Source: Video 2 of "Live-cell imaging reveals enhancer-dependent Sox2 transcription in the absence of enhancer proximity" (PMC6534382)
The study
The authors label two sites on one copy of chromosome 3 in living mouse embryonic stem cells (129/Cast F1 hybrid) and follow their 3D positions, to study how the Sox2 gene and its distal enhancer, the Sox2 Control Region (SCR), are arranged in space.

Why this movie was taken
It is part of the description of how the locus behaves over time in undifferentiated cells. Green is CymR bound to a cuO repeat array 8 kb from the Sox2 start site, marking the promoter region; magenta is TetR bound to a tetO array about 5 kb beyond the SCR, 117 kb from the Sox2 start site. Overlap appears white. Diffuse colour is background fluorescence. Three panels, Cell 1, Cell 2 and Cell 3, show small regions of three separate cells, centred on the locus. Each frame is a maximum-intensity projection of a confocal Z-stack (21-28 planes, 0.3 µm apart), taken every 20 s. The printed clock runs from 0:00 to about 26:00 (read as min:s). Scale bar 1 µm.

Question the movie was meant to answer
How are the two labels positioned relative to each other in each cell, does this change over the recording, and how do the three cells compare?

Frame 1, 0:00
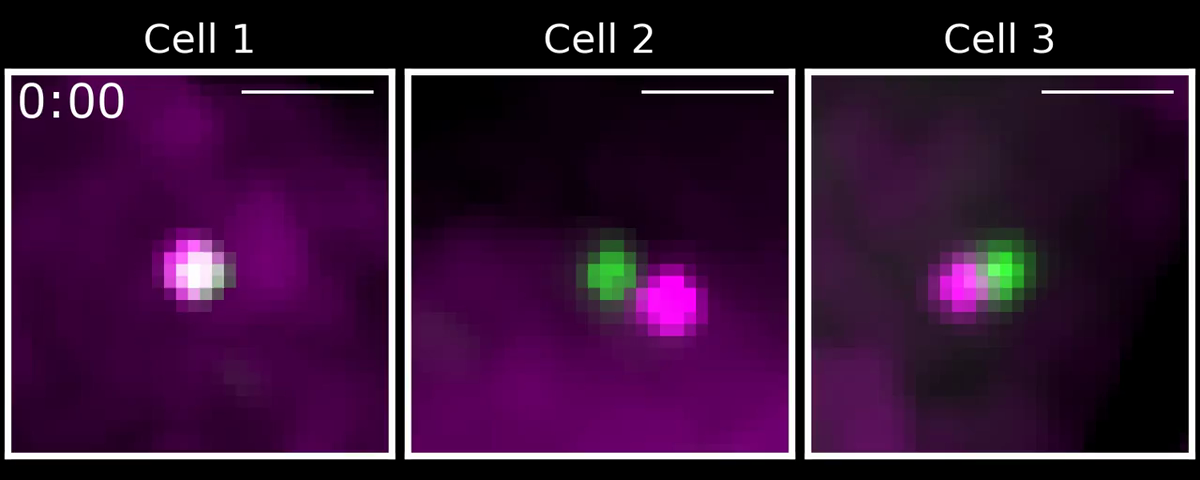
In each of these stem cells, one copy of chromosome 3 carries two tagged sites flanking the Sox2 regulatory unit: CymR marks the promoter side, and TetR sits just beyond the SCR, a little over 100 kb away. Sox2 helps keep the cells pluripotent, and deleting the SCR region removes over 90% of its expression in cis (PMC4259346). In the textbook model, the enhancer acts by looping close to its promoter. The intervening chromatin is a flexible polymer, jostled by thermal and ATP-dependent motion and probably constrained by cohesin and by proteins bound at both ends; a CTCF-bound element in the SCR is dispensable for their contact (PMC9296009). Filming every 20 s tests whether the two ends meet and part within minutes or hold one arrangement. The tags report locus geometry, not transcription or direct promoter-enhancer contact.

The locus starts in a different conformation in each cell. In Cell 1 it is compact, with CymR and TetR almost superimposed. In Cell 3 it is partly open, the tags overlapping at their edges with centres roughly 0.3 µm apart. In Cell 2 it is most extended, with two distinct spots about 0.5 µm apart. Because projection hides depth, these are minimum separations, and Cell 1's tags could still be offset axially. Even 0.5 µm is far shorter than this DNA stretched out (over 30 µm), so the chromatin is heavily folded in all three cells.

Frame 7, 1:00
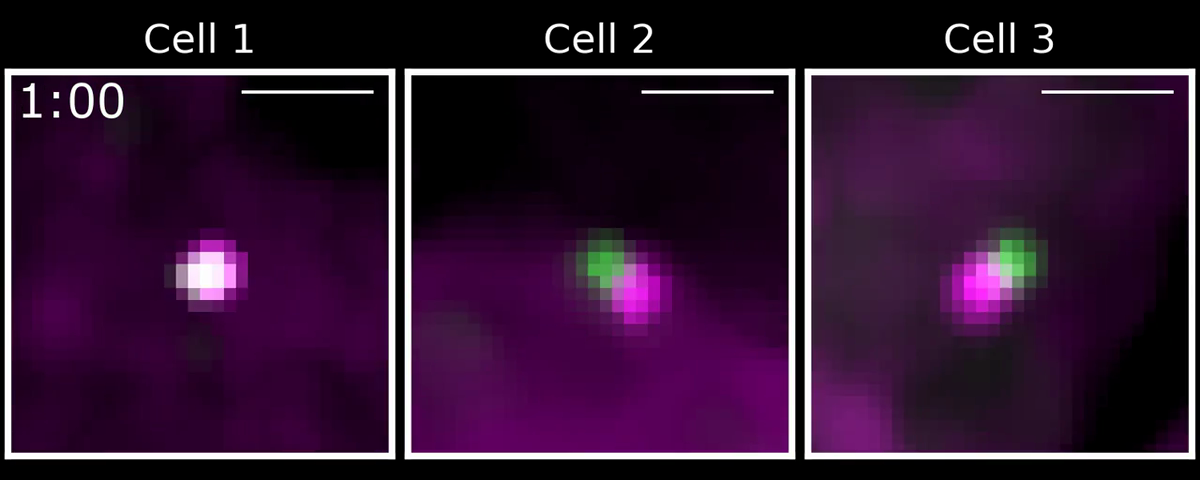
The locus is already changing shape within a minute, as expected for a flexible, jostled chromatin fibre. In Cell 1 the TetR-marked SCR end moves from near-overlap to just over 0.2 µm from CymR by 0:20, on the opposite side from where it began. It swings round and closes in by 0:40, and the tags nearly coincide again at 1:00. The matching end frames therefore hide a brief opening, so overlap here is not a rigidly held loop.

Cell 2 compacts more steadily: its tags stay about 0.5 µm apart at 0:20, then close to about 0.3 µm and overlap at their edges. Cell 3 tightens to under 0.2 µm by 0:40 and reopens most of the way, with its axis tilted.

Thermal and ATP-driven jostling probably explains much of this. Cohesin is an unlikely sole cause of Cell 2's approach: in human cells extrusion brings domain ends together at only about 0.1 kb per second (PMC12695666), a few kilobases in these 40 s. Tilting in depth could also shorten the projected distance.

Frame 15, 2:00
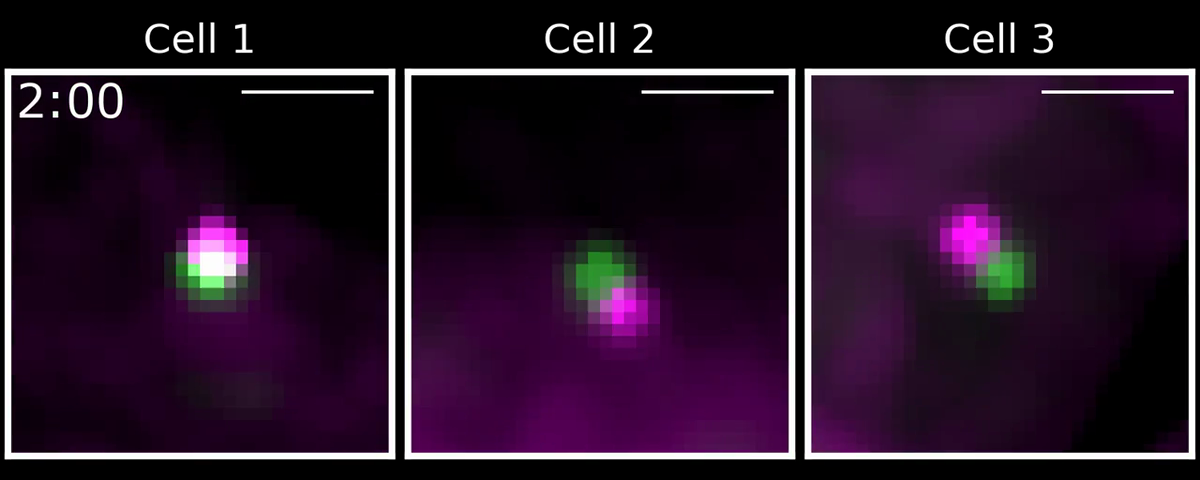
The locus keeps refolding, and Cell 3 shows how quickly: its tags spring apart to just over 0.45 µm, return to about 0.25 µm, nearly merge, then reopen to about 0.35 µm with the TetR-marked SCR end swung to a new side of CymR. Each change takes roughly one 20 s step, and the close approach appears at only one time point, so this chromatin samples much of its range in about a minute without visibly locking together. Passage of one tag over the other in depth could also produce that brief overlap.

Cell 2 stays near 0.3 µm while its axis pivots, so its earlier approach has stalled. This weakens the case for steady cohesin-driven reeling, though paused extrusion remains possible. Cell 1 stays the most compact, its tags 0.10-0.17 µm apart, and the SCR end keeps to roughly one side. Cell-specific folding or tethering could probably persist beneath the fast jostling, but two minutes cannot establish that.

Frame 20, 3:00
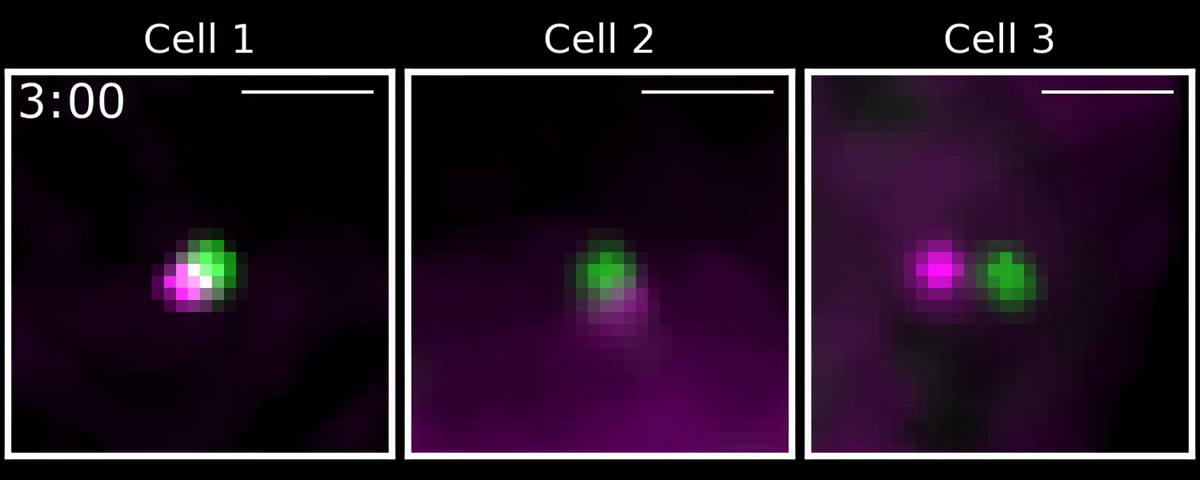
The Sox2 locus opens abruptly in Cell 3 but mainly pivots in the other two cells. Cell 3's tags first draw in from about 0.35 µm to about 0.3 µm. In the last step they part to just over 0.5 µm with a clear gap, making this the most extended locus of the three. A shift this fast fits constrained polymer motion, and nothing suggests the preceding approach was locked in place.

In Cell 1, TetR swings by roughly a right angle around CymR while the spacing stays at 0.15-0.2 µm, so the SCR end no longer keeps to one side. The fibre can thus reorient while staying compact, probably without a rigid bridge, although rotation of the surrounding chromatin could contribute.

Cell 2 pivots at about 0.3 µm. Its TetR signal fades by 3:00, probably through focus or signal fluctuation, so that distance is less certain. Cells 2 and 3 have swapped rank since the start, which weakens the idea of fixed cell-specific folding.

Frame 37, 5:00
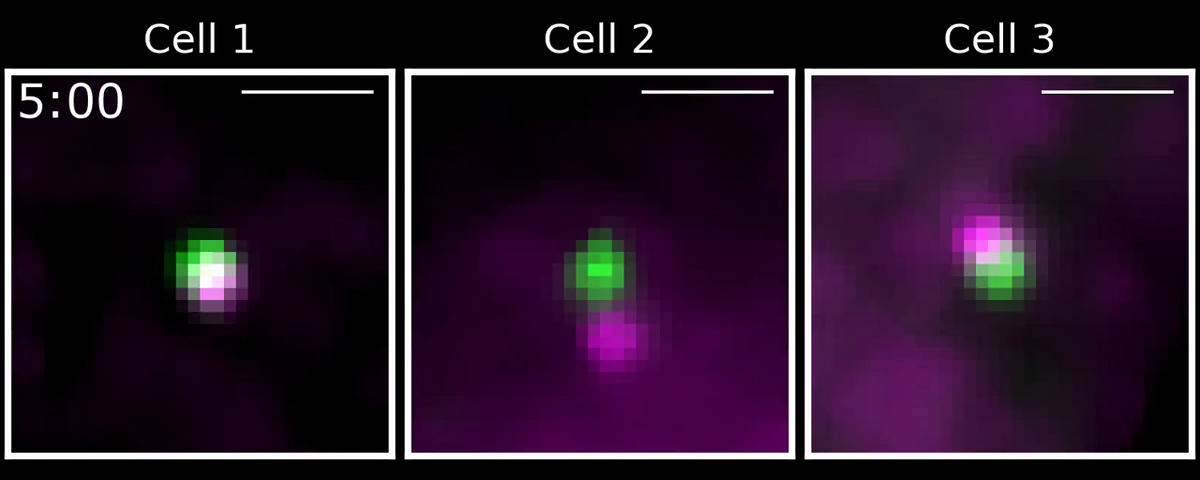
The Sox2 locus unfolds in Cell 2 while it compacts in Cell 3, so the two swap rank again. Cell 2's TetR-marked SCR end draws away from CymR over about two minutes, from 0.3 µm to just over 0.5 µm, undoing its early approach. TetR is distinct again, so its fading at 3:00 was probably a focus or signal fluctuation. Loop extrusion should shorten this distance; release of a cohesin loop could permit the opening, but so could random polymer motion.

Cell 3 loses much of its extension in the first 20 s, falling from just over 0.5 to under 0.4 µm. It pauses there for most of a minute, dips and reopens once, then settles near 0.2 µm for its last three time points, partly overlapped with its axis tilted. The rapid recoil fits a fibre springing back from an extended state.

Cell 1 stays within about 0.2 µm while TetR shifts around CymR. Five minutes of compaction with only brief openings strengthens the case for slow, cell-specific folding there, even as Cells 2 and 3 roam widely.

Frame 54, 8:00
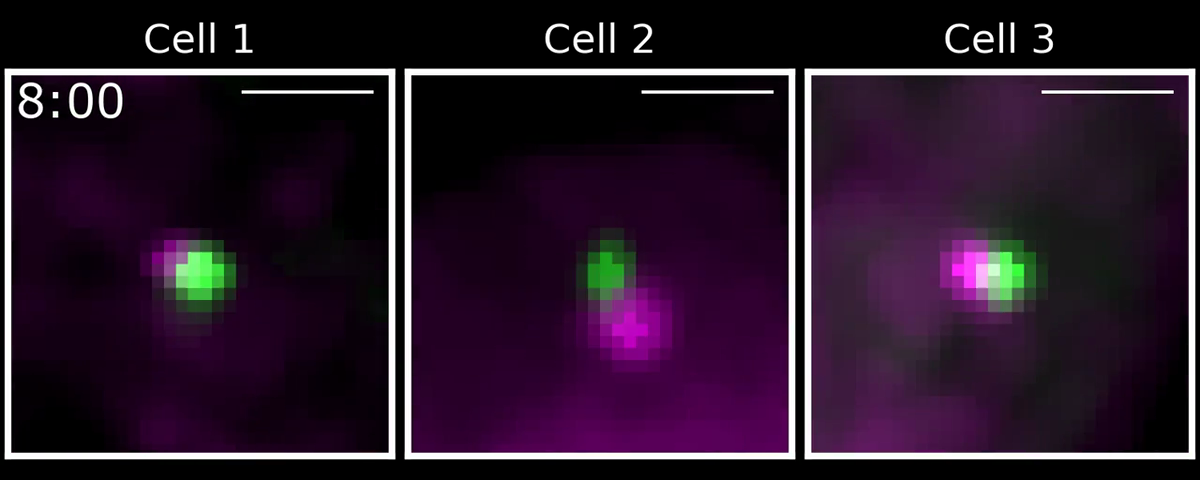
The Sox2 locus now settles into a different range of spacing in each cell, with fast jostling on top. In Cell 2 the fibre stays extended: the TetR-marked SCR end remains about 0.45-0.55 µm from CymR, wobbling on the same side of it. The tags' edges meet again by 8:00, a small closing no larger than earlier fluctuations. A chance stretch should relax faster, as Cell 3's did in one step, so something slower, such as local folding or tethering to neighbouring chromatin, probably holds this locus open.

Cell 1 stays compact but mobile. TetR swings from one side of CymR to another, reaches about 0.25 µm around 7:00, falls back to near-coincidence, and emerges on the opposite side by 8:00. This again argues against a rigid bridge.

Cell 3 is calmer and tighter than before, mostly at about 0.2 µm, with one closer overlap when CymR is dim, so that distance is uncertain. Its earlier wide excursions do not recur in these frames, suggesting that folding regimes can last minutes yet still change.

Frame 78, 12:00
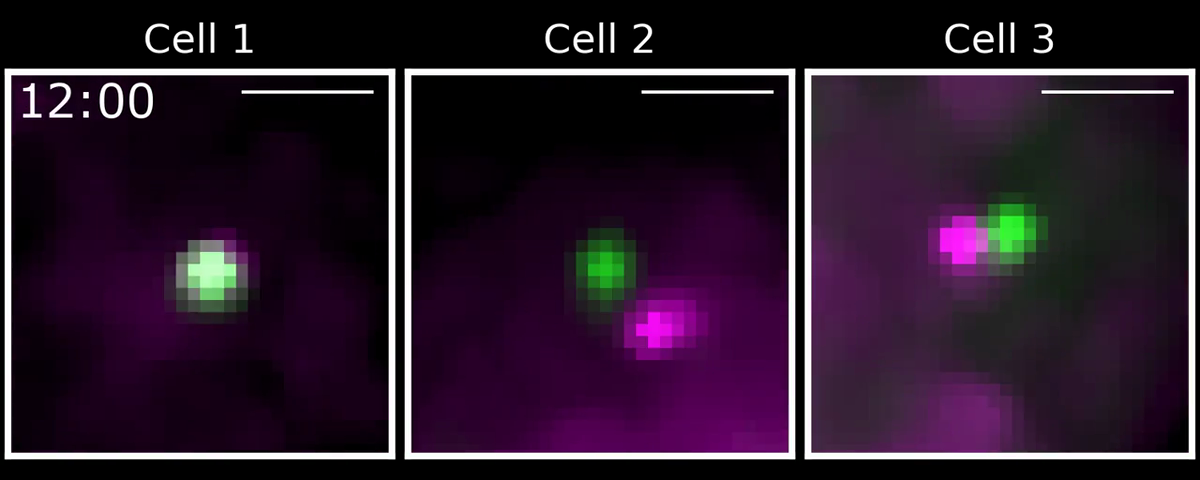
The broad differences seen by 8:00 persist for another four minutes, so each locus keeps a preferred range of spacing while jostling within it. In Cell 2 the TetR-marked SCR end stays on the same side of CymR, mostly at 0.4-0.55 µm. It moves out to roughly 0.6 µm once near 9:40 and again by 12:00, the widest opening so far, with no close approach in these frames. Seven minutes of extension strengthens the case for slowly changing local folding or tethering, though not for which.

Cell 1 remains compact without a fixed geometry: TetR shifts to successive sides of CymR, opens briefly to about 0.2 µm around 9:20 and 10:00, and nearly coincides with it at 12:00.

Cell 3 varies more. Its tags pivot at about 0.25-0.3 µm, then pair closely for three consecutive time points from about 9:40, at 0.16, 0.14 and 0.09 µm. They spring back to almost 0.3 µm in the next step and part to nearly 0.4 µm by 12:00. The ends can thus stay close for the better part of a minute and still part quickly, as a short-lived loop or chance proximity would allow.

Differences between cells outlast the fast fluctuations. They probably reflect slow relaxation of chromatin, but these distances cannot show whether Sox2 transcription differs.

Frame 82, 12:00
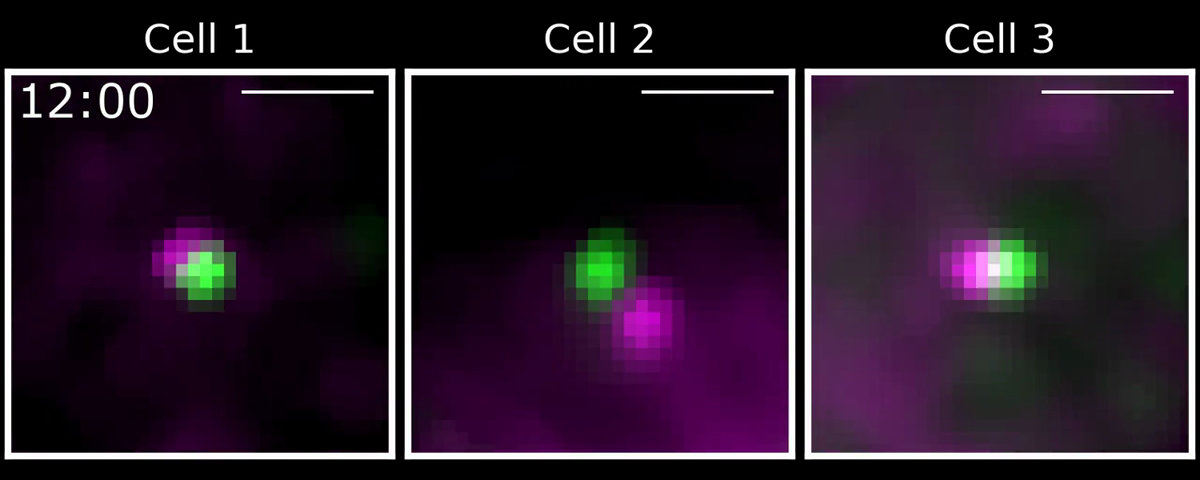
The Sox2 locus keeps fluctuating around each cell's earlier spacing. The changes span two 20 s acquisition steps, about 40 s, although the printed clock still reads 12:00. In Cell 1 the fibre opens modestly: the TetR-marked SCR end slides out from near-coincidence with CymR to about 0.2 µm, so that overlap did not hold either.

Cell 3 does the opposite. Its axis first tilts at about 0.35 µm, then in the last step the tags draw in to roughly 0.25 µm and overlap, briefly making this locus almost as compact as Cell 1's. Depth could hide some remaining separation.

Cell 2 holds its 0.6 µm extension for one further step before relaxing to about 0.5 µm, with TetR still on the same side of CymR. The peak was thus probably a fluctuation on top of an already open fold. These shifts fit constrained polymer motion, without needing enhancer capture or release, and leave the slower differences between cells intact.

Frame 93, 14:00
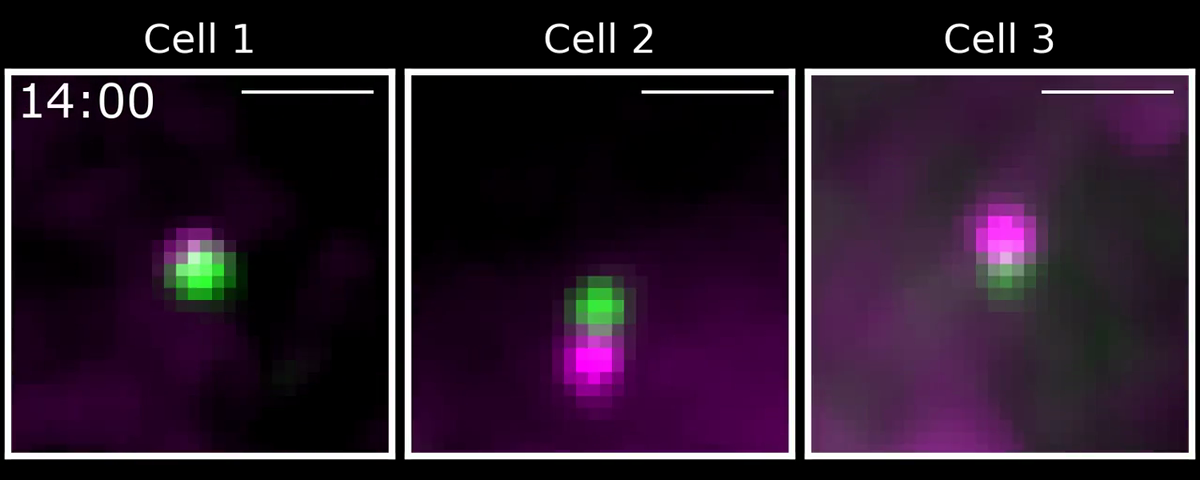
The Sox2 locus in Cell 3 pairs closely again, as it did around 10:00. The CymR and TetR tags stay at about 0.15 µm, strongly overlapped, for three consecutive time points from 13:00. They then part to about 0.3 µm in one step, and the SCR end pivots by roughly 60° around CymR in the last step. CymR is dim by then, so the final spacing, about 0.25 µm, is less certain. A passing cohesin loop or local compaction could prolong proximity, but so could chance in a flexible polymer; either way the state is reversible.

Cell 2 relaxes slowly from about 0.55 to 0.4 µm as TetR swings towards a new side, so whatever holds this locus open permits both pivoting and partial closing. Its widest point coincides with weak TetR signal.

Cell 1 remains compact: TetR shifts sides, nearly coincides with CymR, then emerges opposite at about 0.2 µm before drawing in again. Cell 3's approach temporarily matches Cell 1's compaction, while Cell 2 remains the most open.

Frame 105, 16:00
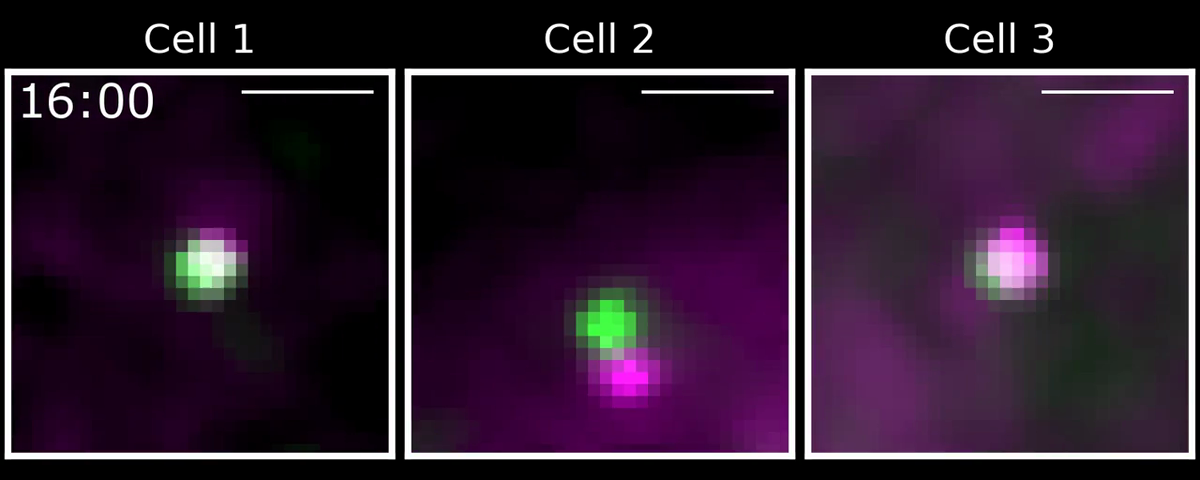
The Sox2 locus folds up in Cell 3 until it is as compact as Cell 1's. Its CymR and TetR tags first separate to just over 0.35 µm, with CymR bright again. Most of the closing then comes in one 20 s step near 15:40, from about 0.35 to 0.15 µm, and the tags sit at about 0.1 µm through 16:00 as the axis turns. So fast a closing is hard to attribute to cohesin extrusion alone, which in human cells brings domain ends together at about 0.1 kb per second (PMC12695666); a random collapse or tilting into depth fits better. This is the third close pairing since about 9:40, suggesting that Cell 3's locus repeatedly visits a compact state.

In Cell 2 the fibre fluctuates between about 0.3 and 0.5 µm. The tags overlap clearly once, at the first 16:00 time point, but reopen to 0.4 µm in the next step as the TetR-marked SCR end swings sideways. Its slow closing has therefore not continued to contact.

Cell 1 stays at about 0.1 µm or less. Its offset changes direction, but shifts this small are close to localization error, so only the compaction is secure.

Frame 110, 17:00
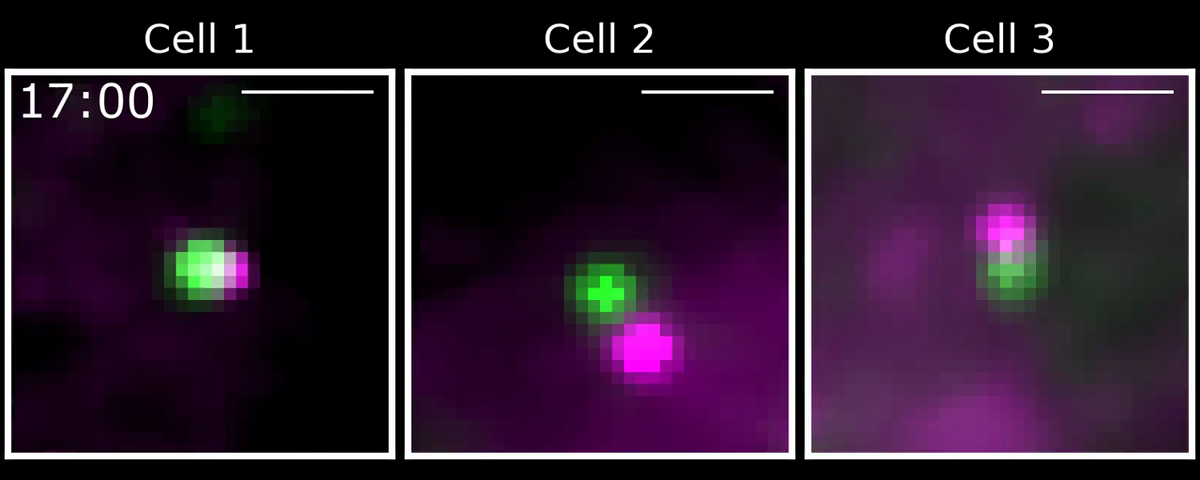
The Sox2 locus in Cell 3 springs open again, so this close pairing did not hold. The CymR and TetR tags stay heavily overlapped through the first step, while the TetR-marked SCR end begins to slip to one side. In the last step they part to about 0.3 µm. The pairing lasted about a minute and ended in a single step, like those near 10:00 and 13:00. It suits a brief random approach or a short-lived cohesin loop, and it argues against stable enhancer capture. CymR is dimmer at 17:00, so that distance is less exact.

Cell 2 re-extends from about 0.4 to 0.5 µm in the first step, then holds that distance while TetR pivots around CymR. Its slow closing has thus reversed, which suggests that the open fold survived the partial compaction.

Cell 1 passes through near-coincidence before TetR emerges on a new side at about 0.15 µm, still compact and still mobile.

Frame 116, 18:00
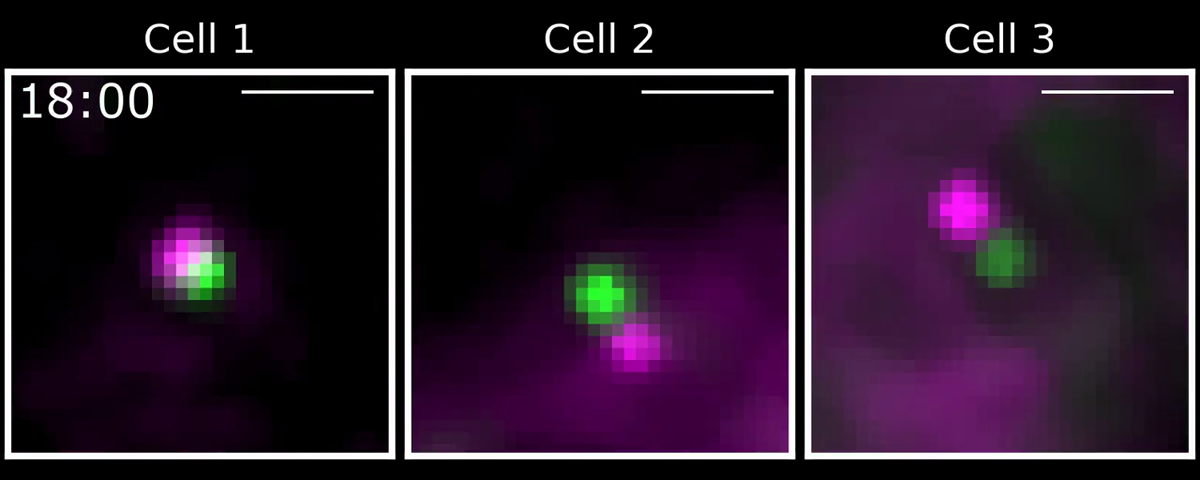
The Sox2 locus in Cell 3 opens to about 0.5 µm, less than a minute and a half after its tags last nearly coincided. The TetR-marked SCR end first pivots around CymR at roughly 0.3 µm, then most of the separation comes in the last 20 s step, leaving barely any overlap. Such wide excursions had been missing since about 3:00, so Cell 3's closer spacing in between did not exclude them. Its fibre probably relaxes quickly across a broad range rather than being held at one spacing.

Cell 2 does the reverse and recovers: its tags close from 0.5 to about 0.35 µm with overlapping edges, then reopen to about 0.45 µm on the same side. This rebound again fits fluctuation around an open fold, though TetR is dimmer at 18:00. Cells 2 and 3 now look similarly extended.

In Cell 1, weakened TetR signal passes through near-coincidence with CymR, then brightens on the opposite side at about 0.2 µm, so compaction persists without a fixed orientation.

